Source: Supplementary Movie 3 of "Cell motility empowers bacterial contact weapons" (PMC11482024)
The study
The authors combine computer models with engineered Pseudomonas aeruginosa PAO1 strains to study how twitching (Type IV pilus) motility and contact-dependent inhibition (CDI), a toxin weapon needing direct cell contact, work together.

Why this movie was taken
To follow the contacts of one attacker cell at single-cell resolution. Wild-type attackers and CDI-sensitive cells (CDI 1 operon deleted), both with pili, were mixed 1:1 on 1.5% LB agar and imaged just before confluency (50x air objective). Left: brightfield, periodically paused to show fluorescence identifying attackers (blue) and sensitive cells (orange); colours are false. A red outline appears to mark the focal attacker, but the available text does not explain it. Right: segmented cells in the same colours, focal attacker cyan, sensitive cells it newly contacts in individual colours. Inset network: cells currently contacting the focal attacker. Brightfield about every 2 s per the caption (Methods: about 1 s), fluorescence about every 30 s. Clock 00:00 to 04:47, apparently min:s. Scale bar 10 µm.

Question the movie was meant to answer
What happens to the focal attacker's position and its set of direct neighbours over about 5 min?

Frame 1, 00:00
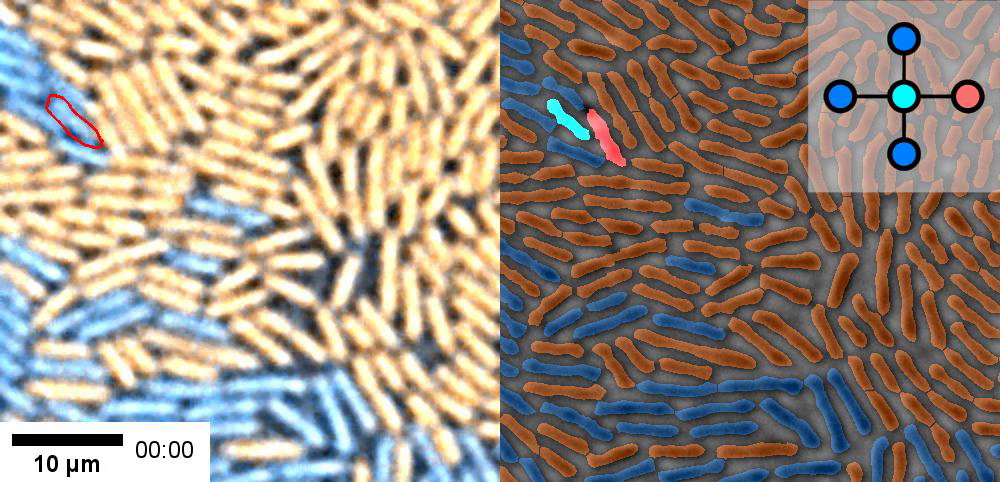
This is a nearly complete monolayer of rod-shaped *P. aeruginosa* on agar, where attackers can harm only the cells they touch. From work on CDI systems generally, an attacker displays the filamentous protein CdiA, exported by its partner CdiB. When CdiA binds a neighbour, its toxic tip is delivered into that cell, and kin survive because they make the immunity protein CdiI. Deleting the CDI operon removes both weapon and immunity, leaving the sensitive strain vulnerable. Both strains also carry Type IV pili, which extend, attach and retract to drag cells over the surface. The movie asks whether this twitching swaps an attacker's neighbours, bringing its short-range weapon to new victims.

At the start, the focal attacker lies at the edge of a small group of its own strain, and the network counts three attackers and one sensitive cell in contact with it. Three of its four contacts are therefore with immune kin. Although mixed 1:1, sensitive cells dominate this field and attackers sit in patches, probably reflecting clonal growth and chance seeding. The rods pack side by side in locally aligned groups, with small gaps where differently oriented groups meet, so cells probably still have room to slide. One frame cannot show movement, and fluorescence reports strain identity, not intoxication.

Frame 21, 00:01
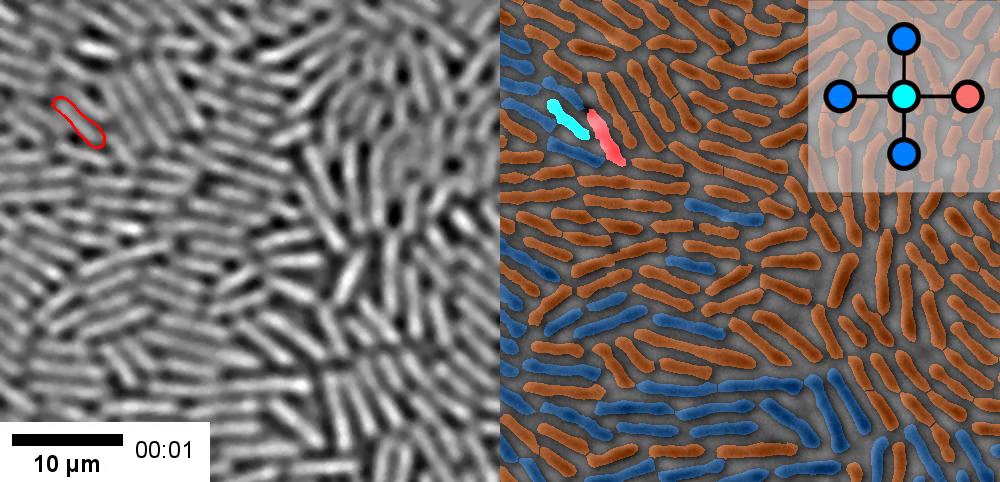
The focal attacker makes at most a small shift over this second, about half a micrometre, and the rods around it barely move. Its outline is redrawn as the image switches from fluorescence to brightfield, so I would not call this a twitch. In labelled *P. aeruginosa* PAO1, single pili retracted at roughly 0.2 µm per second (PMC11868832), so even one productive pull would carry the cell only a fraction of a micrometre in this time. Crowding neighbours could reduce that further.

The contact map and segmented cells are carried over unchanged from 00:00. Three immune kin and one sensitive cell are therefore still its starting contacts, and the map is not separate evidence that those contacts held or that the attacker stayed in place.

The larger change across the monolayer is only the loss of the strain markers. In brightfield, attackers and sensitive cells look like similar intact rods, and the contacted sensitive cell shows no obvious damage. One second of contact cannot tell us whether CdiA has been delivered, because brightfield does not report toxin transfer.

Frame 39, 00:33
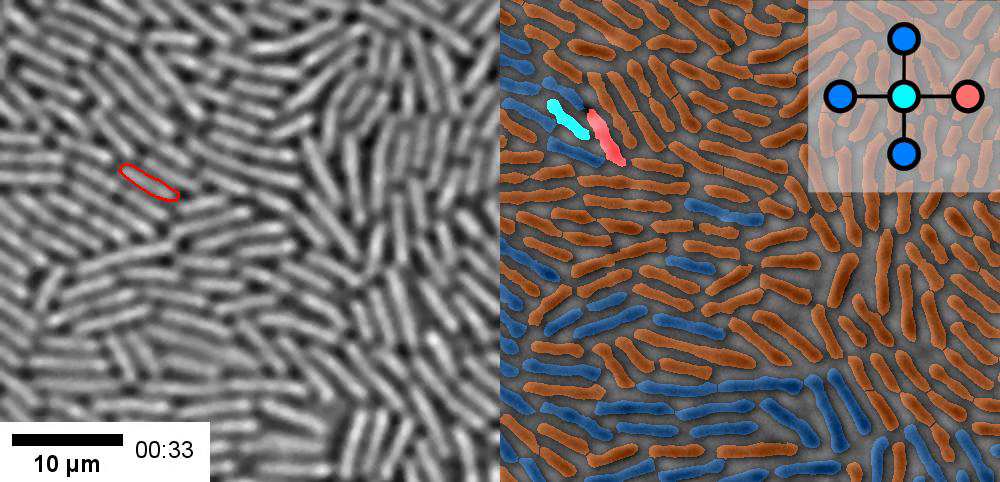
The focal attacker is now travelling through the monolayer, moving about 8 µm in 32 seconds, a little more than one of its own lengths. It creeps at a net 0.15 µm per second until 00:29, covering half the distance, and makes up the rest in the last two steps to 00:33. Cells across the whole field take unusually large steps at that same moment, so more time probably passed than the clock shows, and this is not good evidence of a burst. The creep itself is close to the speed of single pilus retractions.

The attacker moves mostly along its long axis while turning about 15 degrees to a shallower angle. Such lengthwise travel fits twitching, with polar pili pulling against neighbours that give way unevenly. Pili are not visible, however, and cells beside it also slide and realign, so it may be partly carried. Elsewhere, rods pivot, slip lengthwise and close gaps while other groups shift little, so whole-field drift cannot explain the attacker's displacement.

Its neighbours have probably begun to change, but the segmented cells and network still show the starting arrangement.

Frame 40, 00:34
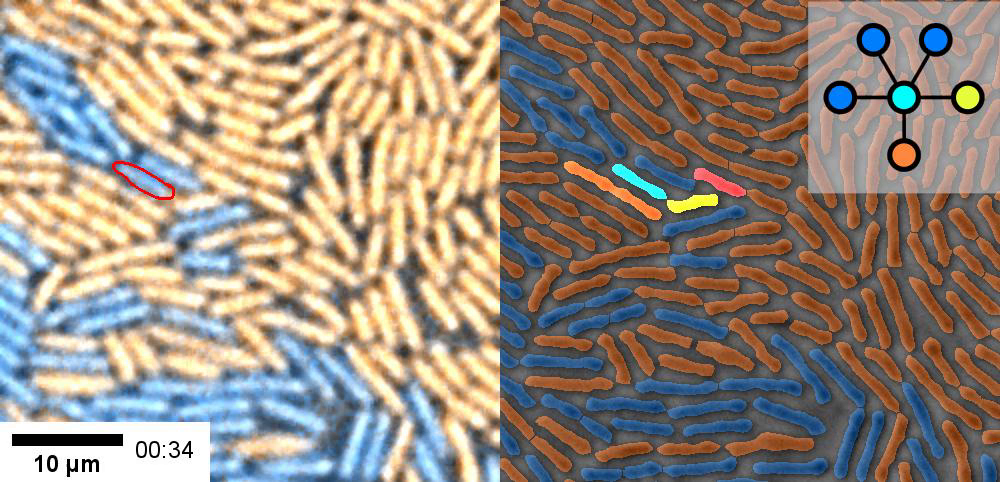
The focal attacker has exchanged its sensitive neighbour for two new ones. The contact map, now updated, shows three kin and two sensitive cells touching it, supporting the neighbour change I suspected at 00:33. This turnover accumulated over about 34 seconds rather than in the last second, when cells barely shifted.

The first sensitive neighbour has itself travelled about 11 µm, ending a few micrometres ahead, with another sensitive cell and a kin cell between them. Movement by both partners thus reshuffles contacts. Fluorescence confirms that the focal cell is an attacker, now in a tongue of kin extending between sensitive cells. This fits group twitching or passive carriage as well as solo travel. It still has three kin contacts, but their shared label cannot show whether these are the same individuals.

Three sensitive cells have now come within CdiA's reach, one after another. The released cell remains rod-shaped and labelled, which neither proves nor excludes toxin delivery; brief contacts between maps could also be missed.

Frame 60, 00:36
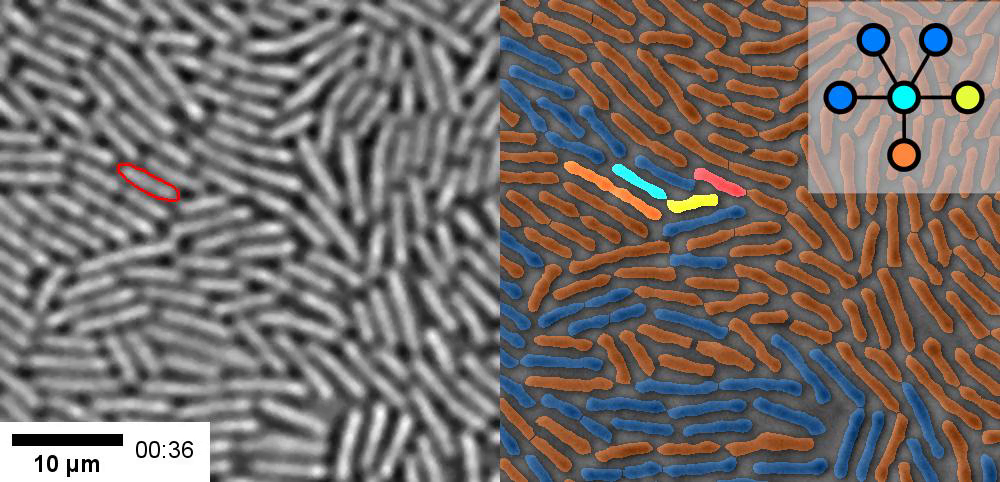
The focal attacker has come to rest after its journey. It occupies the same place and angle as in the brightfield view at 00:33, so the apparent advance of about 0.5 µm since 00:34 belongs to the switch from fluorescence to brightfield rather than to a new pilus pull. Its neighbours are packed along both flanks, which may resist another step, or its pili may not be engaged.

Other cells are still mobile. Well ahead of the attacker, a sensitive rod slides lengthwise by nearly 1 µm beside a small gap between differently oriented groups, while most rods around it hold still. This uneven movement argues against whole-field drift and suggests that gaps give individual cells room to slip, under their own pili or pushed by others.

The network still counts three kin and two sensitive contacts, but it has been carried over from 00:34, so it cannot show whether these contacts persist.

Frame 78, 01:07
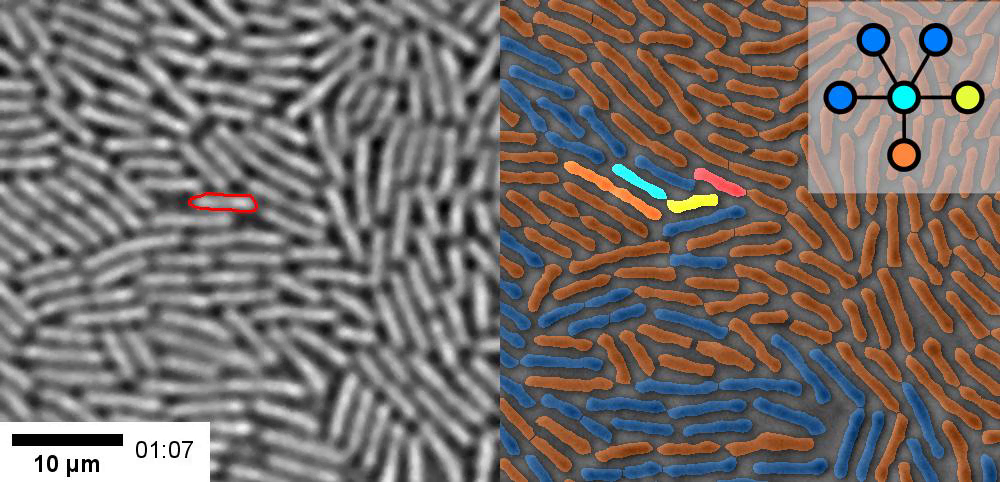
The focal attacker makes another stop-start journey, travelling about 7 µm in 31 seconds. It stays almost in place until 00:46, then steps forward about 2.4 µm by 00:52, near 0.5 µm per second. It then slows to about 0.2 µm per second while turning. A further 2 µm appears in the final step to 01:07, but rods throughout the field jump together there, so that step probably spans more time than the clock shows and need not be a burst. The alternation of stall and step before it fits pilus pulls that succeed when crowded neighbours yield, although pushing or carriage by other cells could contribute.

The attacker also swings through roughly 25 degrees to lie nearly parallel with the stacked rods beside it. Packing against those rods probably guides its turn, favouring travel lengthwise along them. At the end it slides past an adjacent rod that barely moves, so its motion here is not simply shared flow.

Such slippage should bring new cells within CdiA's reach. The network still shows the 00:34 contacts, however, so neither new victims nor the ratio of kin to sensitive neighbours can yet be read.

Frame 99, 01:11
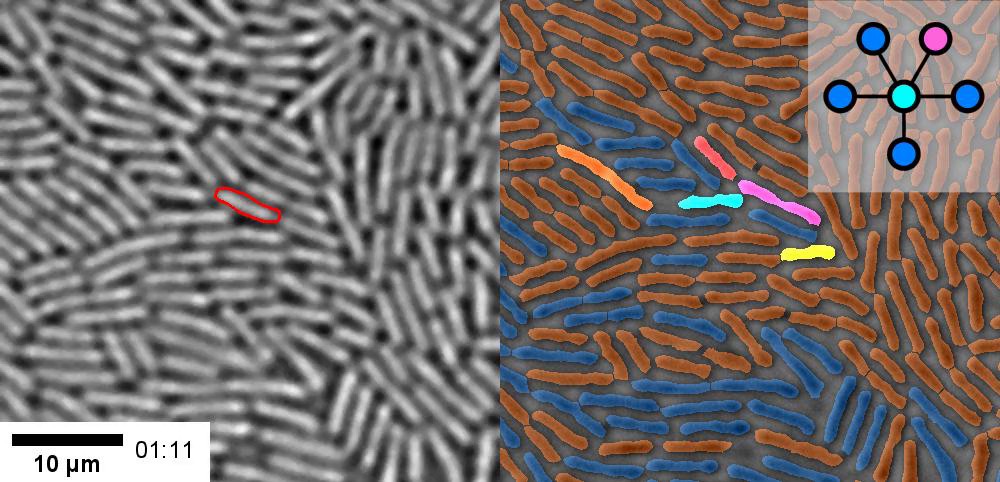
The focal attacker has shed both sensitive contacts and gained a new one, bringing its recorded tally to four. The refreshed map, from 01:09, shows four kin and one sensitive neighbour, supporting the turnover I expected at 01:07. Of the two lost contacts, one cell was left behind after shifting only 1 to 2 µm, while the other ran about 11 µm, outpacing the attacker's own 7 µm. Movement thus trades victims rather than simply adding them: deeper among kin, this attacker now has fewer simultaneous targets.

Between the map and 01:11 it advances another 2 to 3 µm, tilting about 25 degrees to follow the diagonal rods ahead. Other mobile cells also move farther than usual across this fluorescence pause, so the interval is probably longer than the clock's two seconds and no speed can be read from it. The direction is clearer: the rod beneath it stays put, while the kin cell just ahead advances a similar distance and rods beyond hold still. The two are therefore probably moving in tandem, by pushing or pulling. The map predates this move.

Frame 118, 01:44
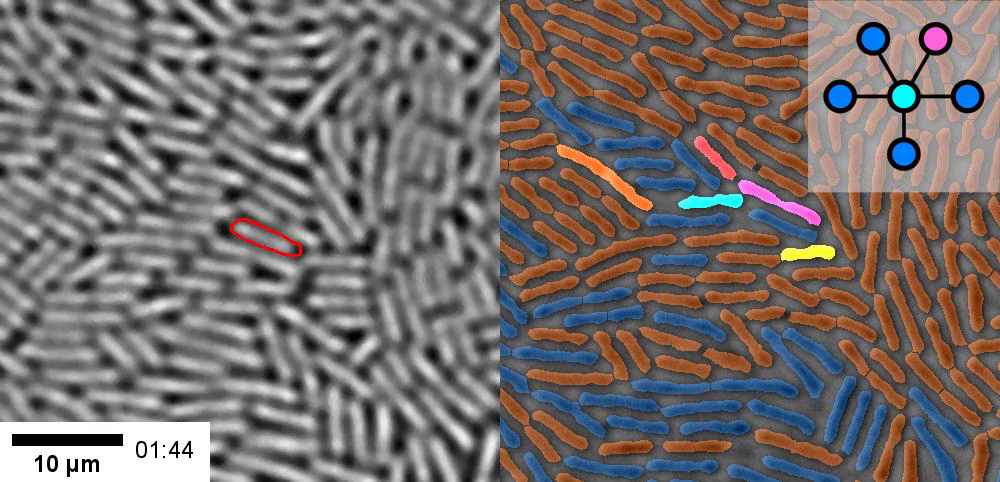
The focal attacker's forward run ends, and it now shifts mostly sideways before stalling. It carries on along its long axis for about 2 µm until 01:16, then gains almost no forward ground. Until 01:33 it is displaced roughly 2 µm across its axis, swinging nearly parallel to the horizontal stack below and then back to a diagonal. After that it hardly moves.

Pili in *P. aeruginosa* act mainly at the poles, so sideways motion suggests that neighbours are shoving or carrying it. Rods on the side it moves toward shift up to about 1 µm the same way, while the sensitive group across the boundary ahead stays put, so this is local shared flow rather than drift of the field. Ahead, stacked rods abut others lying almost perpendicular, a boundary that probably blocks lengthwise sliding. A gap meanwhile opens behind its rear pole, suggesting that contact is lost there.

Its wider appearance at 01:39 coincides with field-wide blur and reverses, so it is not swelling. The contact map still dates from 01:09, leaving its current victims unknown.

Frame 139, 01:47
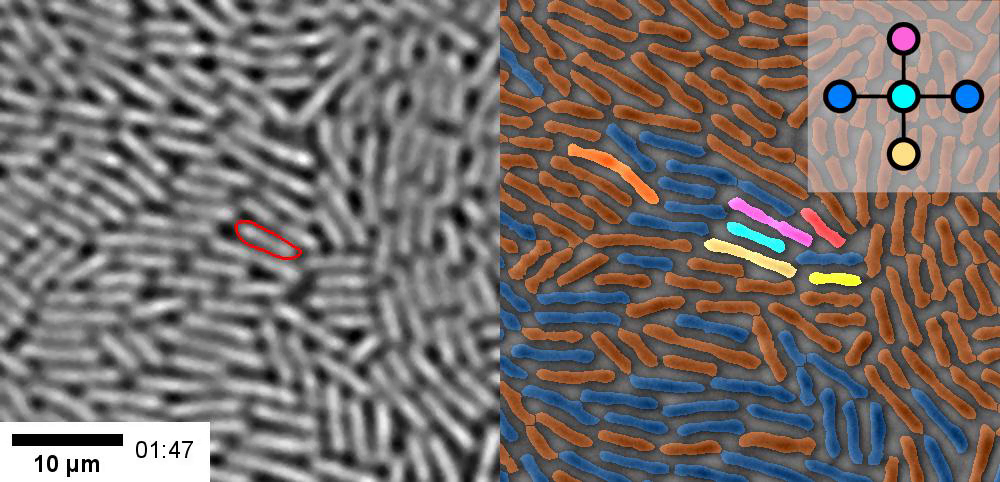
The focal attacker has regained sensitive neighbours within its weapon's reach. The refreshed map, from 01:46, shows two kin and two sensitive contacts, against four and one at 01:09, and its recorded tally reaches five sensitive cells. The exchange built up over a net 5 µm of travel in 37 seconds; in these last 3 seconds the attacker barely shifts.

One sensitive neighbour is retained, but the attacker has slid from touching it near the front pole to lying alongside it, and the new one lines the opposite flank. Such side-by-side packing probably gives CdiA more shared surface than a tip contact, though delivery is not visible. A sensitive cell lost earlier has meanwhile run about 12 µm, overtaking the attacker.

Fluorescence shows kin at its front pole, abutting nearly perpendicular sensitive rods. This kin cell is probably the one from 01:11, having advanced about as far as the attacker, which supports tandem travel and a shared jam at that boundary.

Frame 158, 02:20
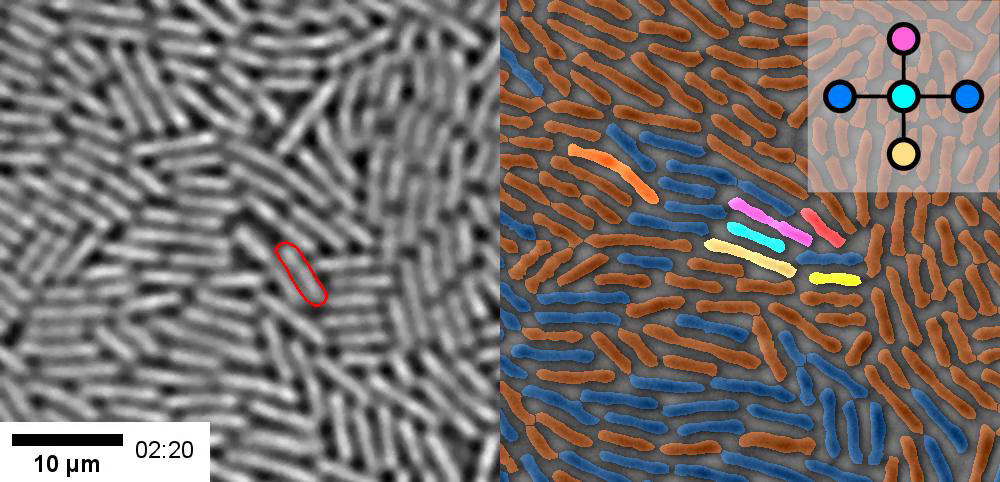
The focal attacker leaves its jam while turning rather than pushing straight through. Until 02:05 it gains almost no ground, but its front pole swings about 10 degrees, away from the kin cell and stacked rods ahead. It then slides about 2 µm by 02:15, near 0.2 µm per second, turning as it goes. A further 2 µm or so comes almost entirely in the last step to 02:20, when cells across the field also jump, so that step probably hides extra time and need not be faster. Overall it has turned about 30 degrees. This fits polar pili pulling it into a newly accessible gap beside the stack, though shoving by neighbours could have steered it. If the kin cell ahead stayed in that stack, their tandem travel has ended.

A rod along its flank appears left behind, so this is not simply shared flow. Elsewhere, a group behind the attacker steepens while adjoining rods settle nearly horizontal, creating a new alignment boundary. Neighbours thus reorient collectively as well as slide individually.

Its front now borders the stack's ends, where sensitive cells lay at 01:47, so new contacts or a re-encounter are likely. The unrefreshed map cannot confirm either.

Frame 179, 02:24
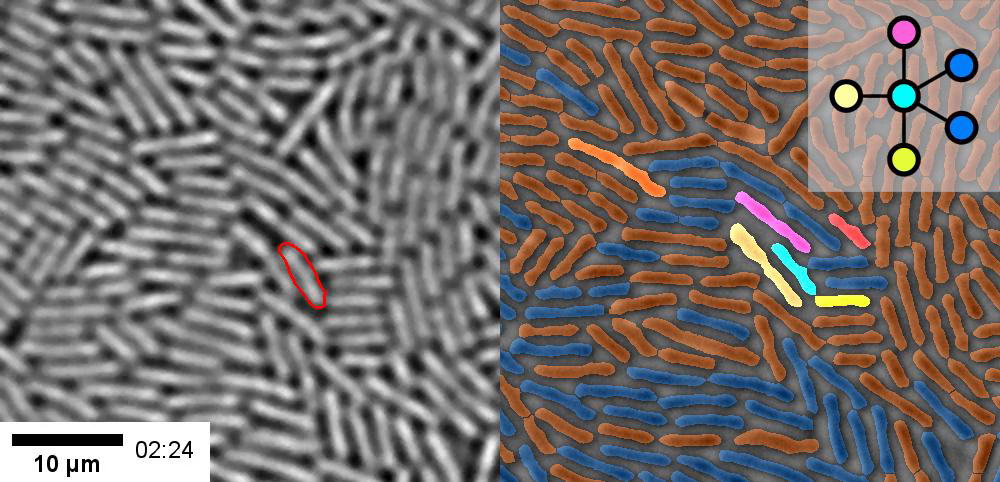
The focal attacker has now turned its weapon mostly outward. The map, refreshed at 02:22, shows three sensitive and two kin contacts, the first time sensitive neighbours outnumber immune kin. The change built up over about 35 seconds, a net move of roughly 4.5 µm; since 02:20 the attacker has barely shifted, so its latest slide has ended.

It kept both previous sensitive neighbours. One turned almost in parallel with it, preserving side-by-side contact, while the other stayed nearly in place and now touches only near its rear. The third is a re-encounter, as I suspected at 02:20: a sensitive cell touched earlier, now against its front pole. The tally therefore stays at five, so motility can also revisit old targets, giving CdiA another opportunity.

Two kin rods now occupy the stack beside its front flank, supporting the end of tandem travel. The re-encountered cell lies about 2 µm farther down, probably displaced as kin wedged in. All five recorded targets remain rod-shaped.

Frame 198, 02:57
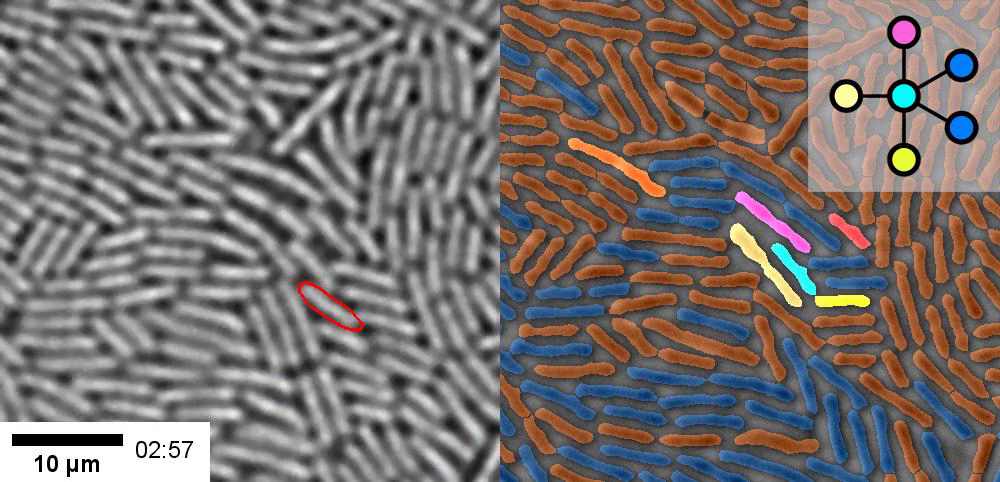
The focal attacker now makes only a slow net advance of about 4 µm in 33 seconds and instead gains access by turning. It creeps about 2.5 µm deeper by 02:41, near 0.15 µm per second, so its slide had only paused at 02:24. It steepens by about 10 degrees, stalls until about 02:47, then swings back some 25 to 30 degrees, mostly after 02:52.

That late swing is shared. The rods ahead, nearly horizontal at 02:52, now tilt toward the attacker's new angle, while a packet of steep rods expands beside its rear flank. Probably these neighbours pushed its rear or yielded at its front, although a pull by polar pili could have helped. Rods behind have also merged into a smoother arc, so local alignment is being rebuilt collectively.

The steep rods may be replacing the sensitive cell near its rear, but the contact map dates from 02:22, so neither their strain nor any new victims can yet be read.

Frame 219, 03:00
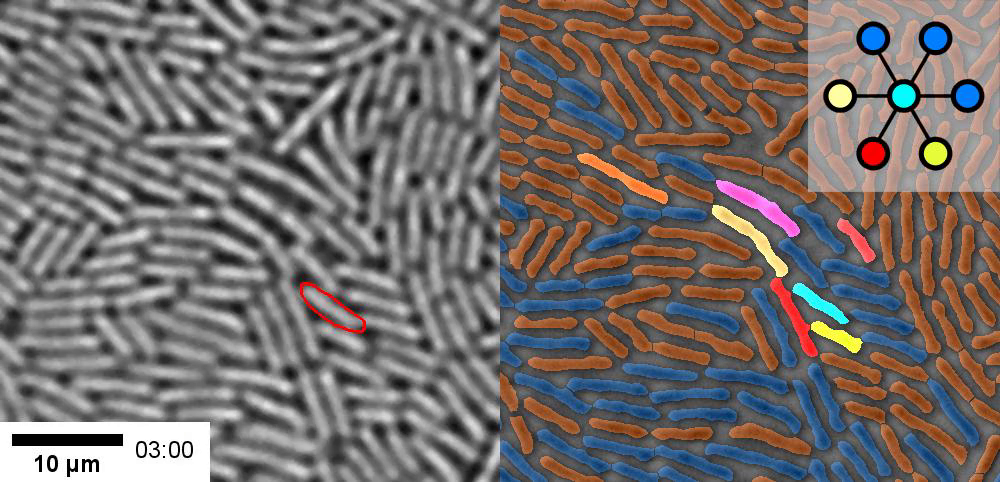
The focal attacker now touches more cells than in any earlier map, including its sixth recorded victim, a sensitive cell. It barely moves in these 3 seconds, so the map refreshed at 02:59 records contacts built up during the preceding advance and swing: three kin and three sensitive cells.

Two sensitive neighbours persist, but their contacts are rearranged. The one at the front pole turned about 25 degrees with the rods ahead and now lies along the attacker's flank, supporting the shared rotation I inferred at 02:57. The former flank cell slid nearly 3 µm backward as the attacker advanced, leaving mainly end contact. The new target, a steep sensitive rod, took its place, with kin beyond it, so the expanding packet is mixed. My guess about the rear was only partly right: kin, not this rod, now separate the attacker from its lost sensitive neighbour.

Opposing slippage and rotation thus bring new targets within CdiA's reach, though toxin delivery remains unseen.

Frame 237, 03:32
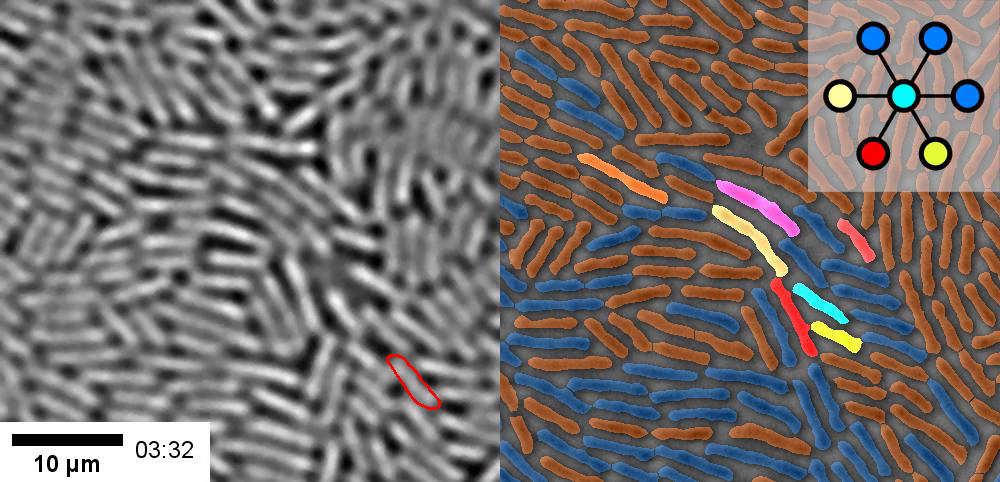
The focal attacker has broken out of its six-cell cluster, travelling nearly 10 µm in 32 seconds, its longest trip between recorded frames so far. It covers almost 7 µm of this at a steady net pace of about 0.2 µm per second until 03:30, first tilting shallower by about 10 degrees and then steepening by more than 20. The turn around 03:23 does not quicken it. The last 3 µm come in the single step to 03:32, where cells across the whole field also move several times farther than usual, so unseen time has probably passed and the pace there cannot be read. A sustained creep like this fits repeated pilus pulls along a yielding path, although cells behind could also be pushing.

A space opens where the curved rods meet the attacker's former position, while the steep packet stays largely in place and splays. The attacker has therefore probably lost the steep sensitive rod at its rear, so that contact may have lasted under a minute. It is entering a patch that was mostly sensitive at 02:59, making new targets likely, but the map still dates from then. The stronger dark gaps elsewhere partly reflect changing focus, not cell loss.

